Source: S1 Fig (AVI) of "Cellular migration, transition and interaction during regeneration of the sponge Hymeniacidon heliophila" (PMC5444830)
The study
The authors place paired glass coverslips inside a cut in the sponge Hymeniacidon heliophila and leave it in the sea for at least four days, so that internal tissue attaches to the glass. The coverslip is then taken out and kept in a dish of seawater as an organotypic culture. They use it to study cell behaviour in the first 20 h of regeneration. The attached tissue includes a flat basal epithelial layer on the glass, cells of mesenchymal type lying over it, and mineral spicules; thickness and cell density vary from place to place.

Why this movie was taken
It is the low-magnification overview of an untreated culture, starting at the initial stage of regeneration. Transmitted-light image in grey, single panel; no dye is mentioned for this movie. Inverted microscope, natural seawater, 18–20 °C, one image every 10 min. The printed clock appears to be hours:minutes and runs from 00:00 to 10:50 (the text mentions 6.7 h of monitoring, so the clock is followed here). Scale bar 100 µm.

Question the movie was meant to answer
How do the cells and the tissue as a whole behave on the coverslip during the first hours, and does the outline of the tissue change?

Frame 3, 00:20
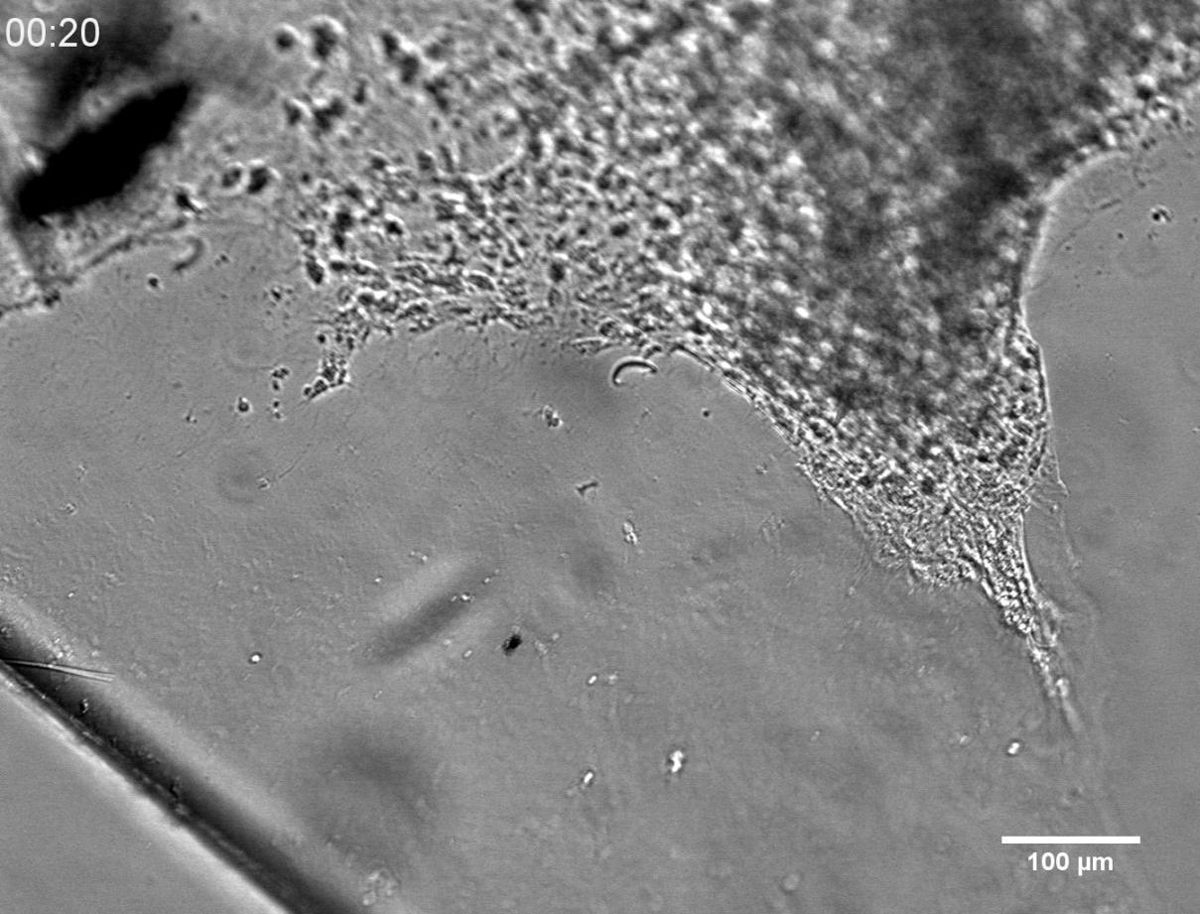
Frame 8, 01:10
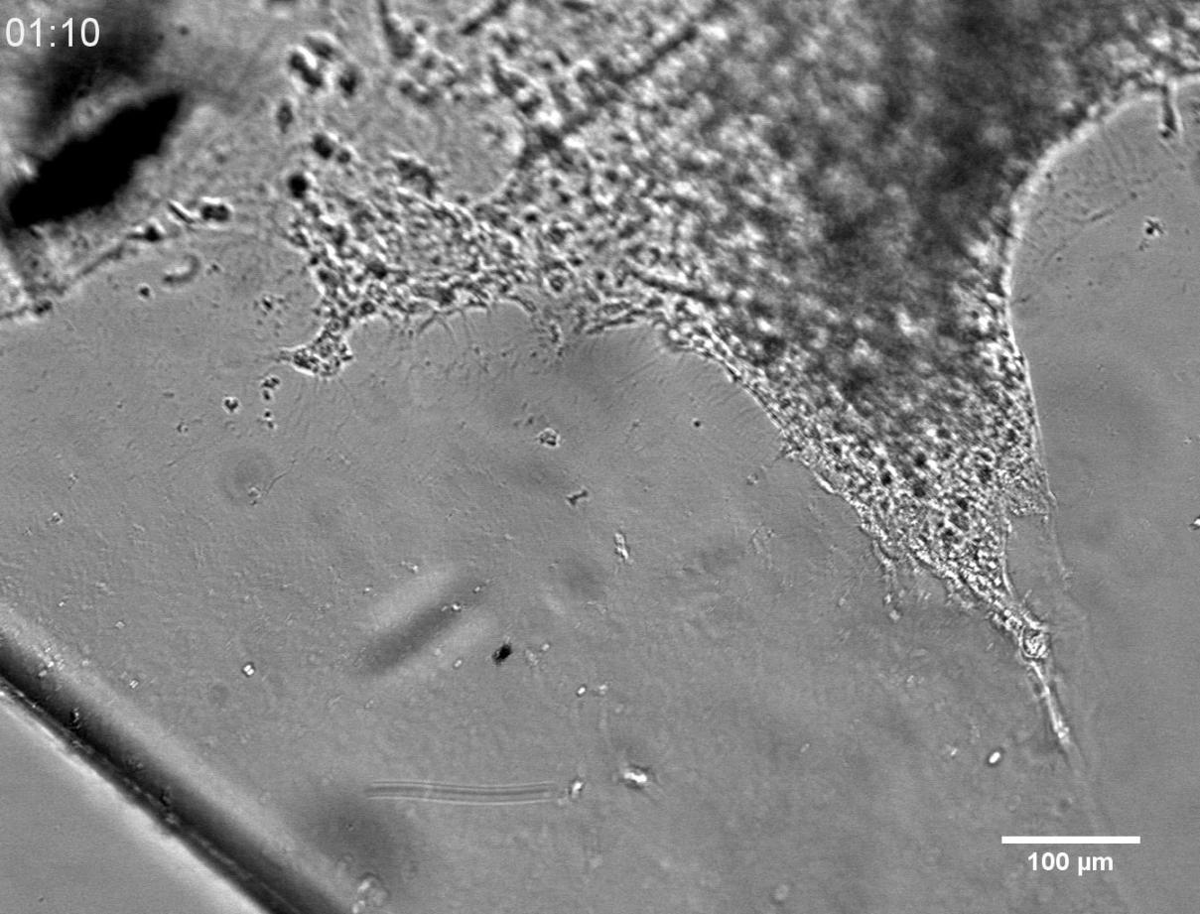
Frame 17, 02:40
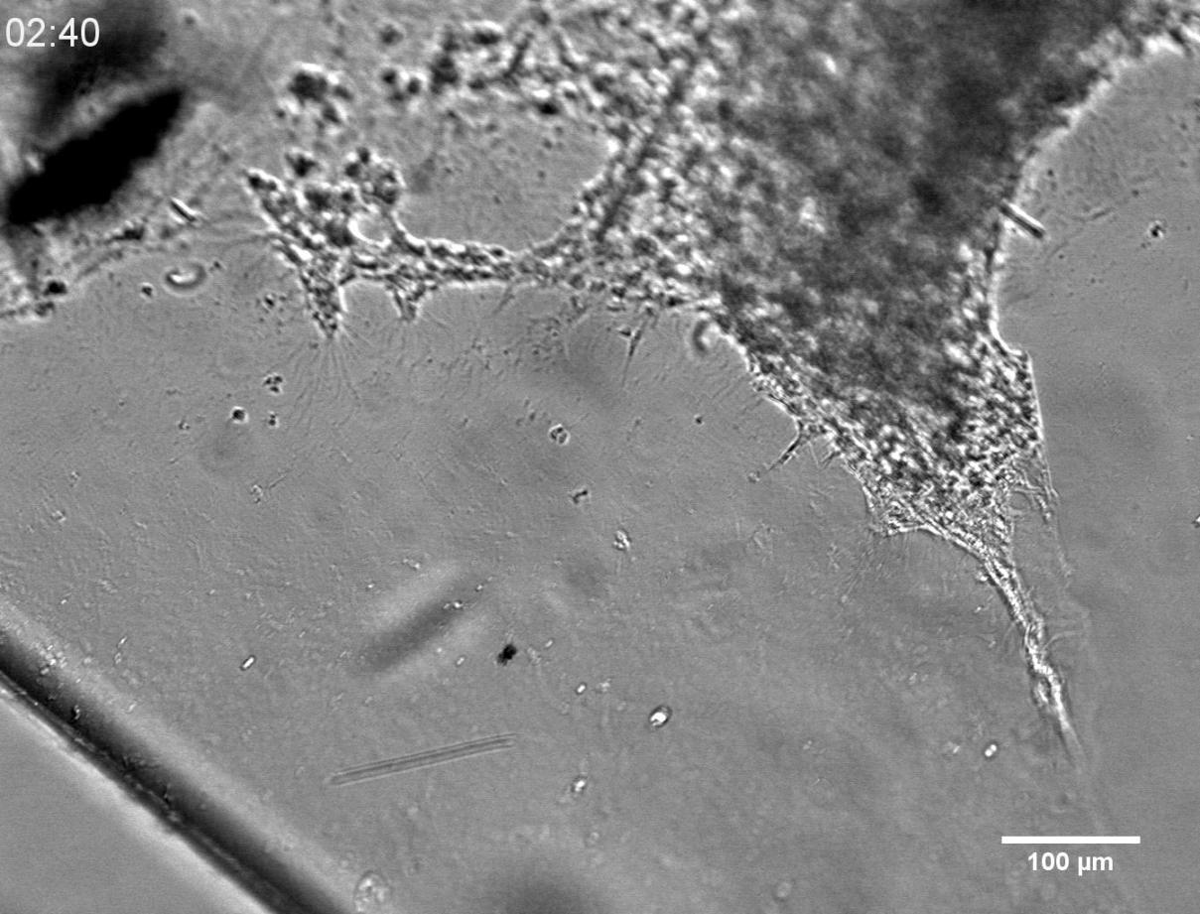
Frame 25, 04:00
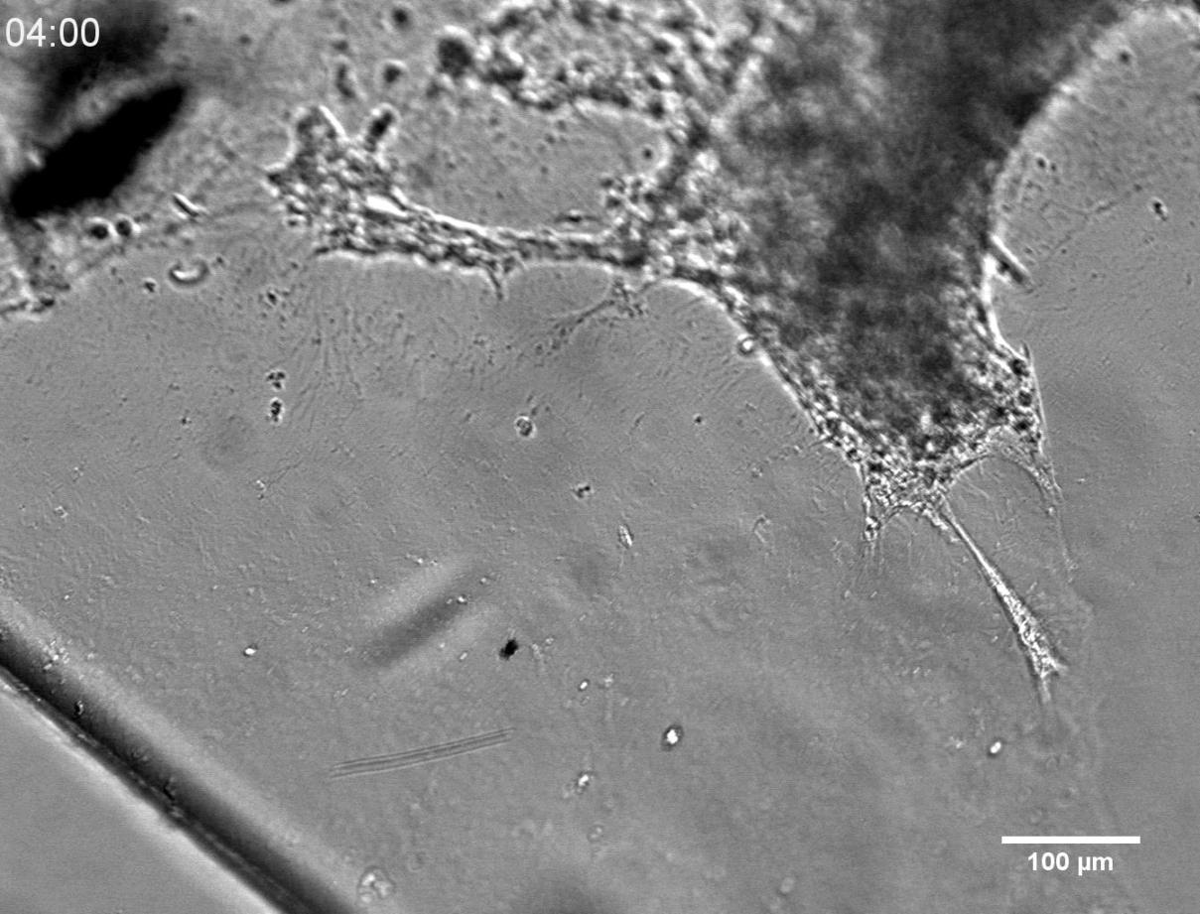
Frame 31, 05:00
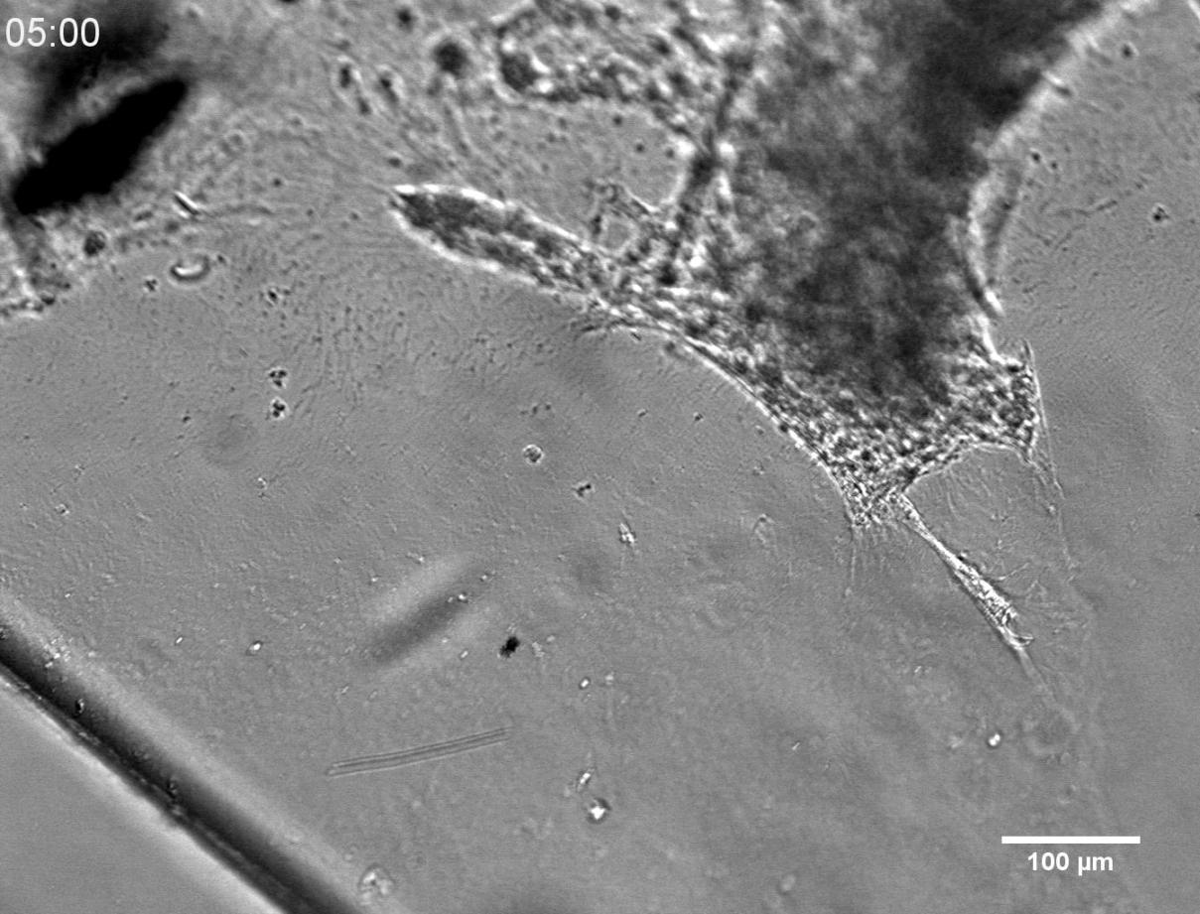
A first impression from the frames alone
Tissue opens a hole away from its free margin, then breaks the rim and recoils, as in active dewetting. A clear patch forms inside the cell layer, enlarges to roughly 150 µm with cells gathered at its border, and reduces the outer rim to a bridge a few cells thick. The bridge's outer hold then fails. Hole opening followed by rim collection and breakage resembles dewetting of contractile epithelia known from other systems. Here it happens in a mixed sponge tissue early in regeneration. Whether the basal epithelium itself ruptures or only the overlying cells depart is not resolved.

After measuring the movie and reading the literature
Contracting sponge tissue opens gap, then lets go
In one film of sponge tissue contracting on glass, a small thin spot widens into a large patch free of the upper cells, the strip beside it thins to a bridge, and the bridge's far end lets go and is reeled in, leaving fixed specks behind.

What this film cannot say comes first. Contractility, tension and the identity of the patch floor were not tested, and every statement below rests on one patch, one bridge and one release in one movie.

As the explant contracts, its thin left flank does not only shrink from outside. A patch free of upper cells grows inside it from about 700 to 11,000 µm2 in three hours. The strip on its outer side thins from 93 to about 40 µm. From about clock 04:40 the left end of that bridge lets go, and the tip retracts 237 µm in 40 minutes, ending as a rounded lump. Registration on debris leaves the event intact.

Three parts of the first reading change. The patch does not begin at frame 6: a 40 µm gap is there in the first frame, among sparse cells, and its upper-left border stays loose for long. A second gap of similar size closes within 30 minutes, so one of two grew. And no break within the rim is seen; an end releases.

The opening is lopsided. Tissue right of the patch moves towards the dense mass at 0.37 µm/min, the mass itself at 0.07. Movement of the left node is at the resolution limit, so a pull from that side is not shown. The edge also advances about twice as fast as the tracked flow, which flow alone does not explain. A weak spot widened by retraction towards the dense tissue is the best reading, but crawling is not excluded.

Specks in the patch keep their places for hours and do not shift measurably at release. That test had six windows in the patch, and debris elsewhere is equally fixed. Static texture is stronger inside the old outline than just beyond its 22 µm fringe, yet rises again farther away. Something fixed is there; whether it is living epithelium, collagen footprint or debris is open. Fig 13 shows collagen footprints on vacated glass beside an arch of cells, which favours footprints.

The paper prints the event in Fig 5 as tissue contraction only, and reports basal gaps separately as epithelial-mesenchymal transition. None of five other films shows the full sequence; S3 and S4 show loosely related openings.

The same order of events is established, with a model, in contracting smooth-muscle sheets. What is new is one example in layered sponge tissue. A membrane or nuclear stain of the floor and a myosin inhibitor would settle the two open points.

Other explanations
1. Rupture and dewetting of one contractile sheet, baring glass with debris on it (~0.15). For: smooth edge lined with cells, growth then plateau, rounding tip. Against: gap at start, leaky border, lopsided opening, more texture inside the old outline than just outside; the last point is weak because fixed specks could be debris.
2. Crawling or streaming of cells without tissue tension (~0.15). For: the paper stresses migration and filopodia; no contractility test; edge faster than tracked flow. Against: strip straightens, its end is held, then the whole strip is drawn in.
3. Epithelial-mesenchymal transition opening basal gaps as in Fig 11: may act together with any of these; not testable here without nuclei.
4. Canal or chamber dilating (~0.03): no depth data; against, it opens to the outside and no lining is seen to persist.
5. Focus, drift or display artefact (<0.02): survives registration.

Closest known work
PMC10008632 (opened in passages), nearest: smooth muscle cell sheets; a hole opens, cells retract, part of the aggregate tears off the substrate and rounds up; modelled as brittle fracture then active dewetting. Same: order of events. Different: one vertebrate cell type, holes in a near-continuous sheet, speeds of ~150 µm/h against ~22 µm/h tracked flow here, mechanism modelled there. What is left as new: only that a similar sequence occurs once in layered sponge tissue, over a floor that keeps fixed specks.
PMC5444830 (source, opened): contraction, basal gaps and footprints reported; not this sequence.
PMC13469578 (opened in passages): simulated spontaneous holes that persist or heal; cites MDCK holes and Trichoplax ruptures.
PMC4556153 Halisarca regeneration (not opened; abstract opening): no hole opening in what was seen.
Douezan & Brochard-Wyart 2012 and Perez-Gonzalez 2019 are known here only as references in PMC10008632; not opened.

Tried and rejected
Elastic floor test at release: no shift above ~1 µm, but 6 windows in the patch; says only that visible specks are fixed. Texture match with S7 basopinacoderm at equal scale: similar amplitude (6.3), but the S7 cell bodies are not clearly recognisable in the S1 patch; not decisive, and if anything against an S7-like intact epithelium. S2 comparison window contained cells; discarded. Critical gap size: 1 of 2 gaps grew, 1 closed, at similar size; no size rule can be drawn. Left-hand pull: at the resolution limit, dropped. Tip position before frame 26 lies at the edge of the measuring window and is not used; the frame of fastest retraction differs by eye (31-32) and by mask (32-33), so only the 40-min total is used.

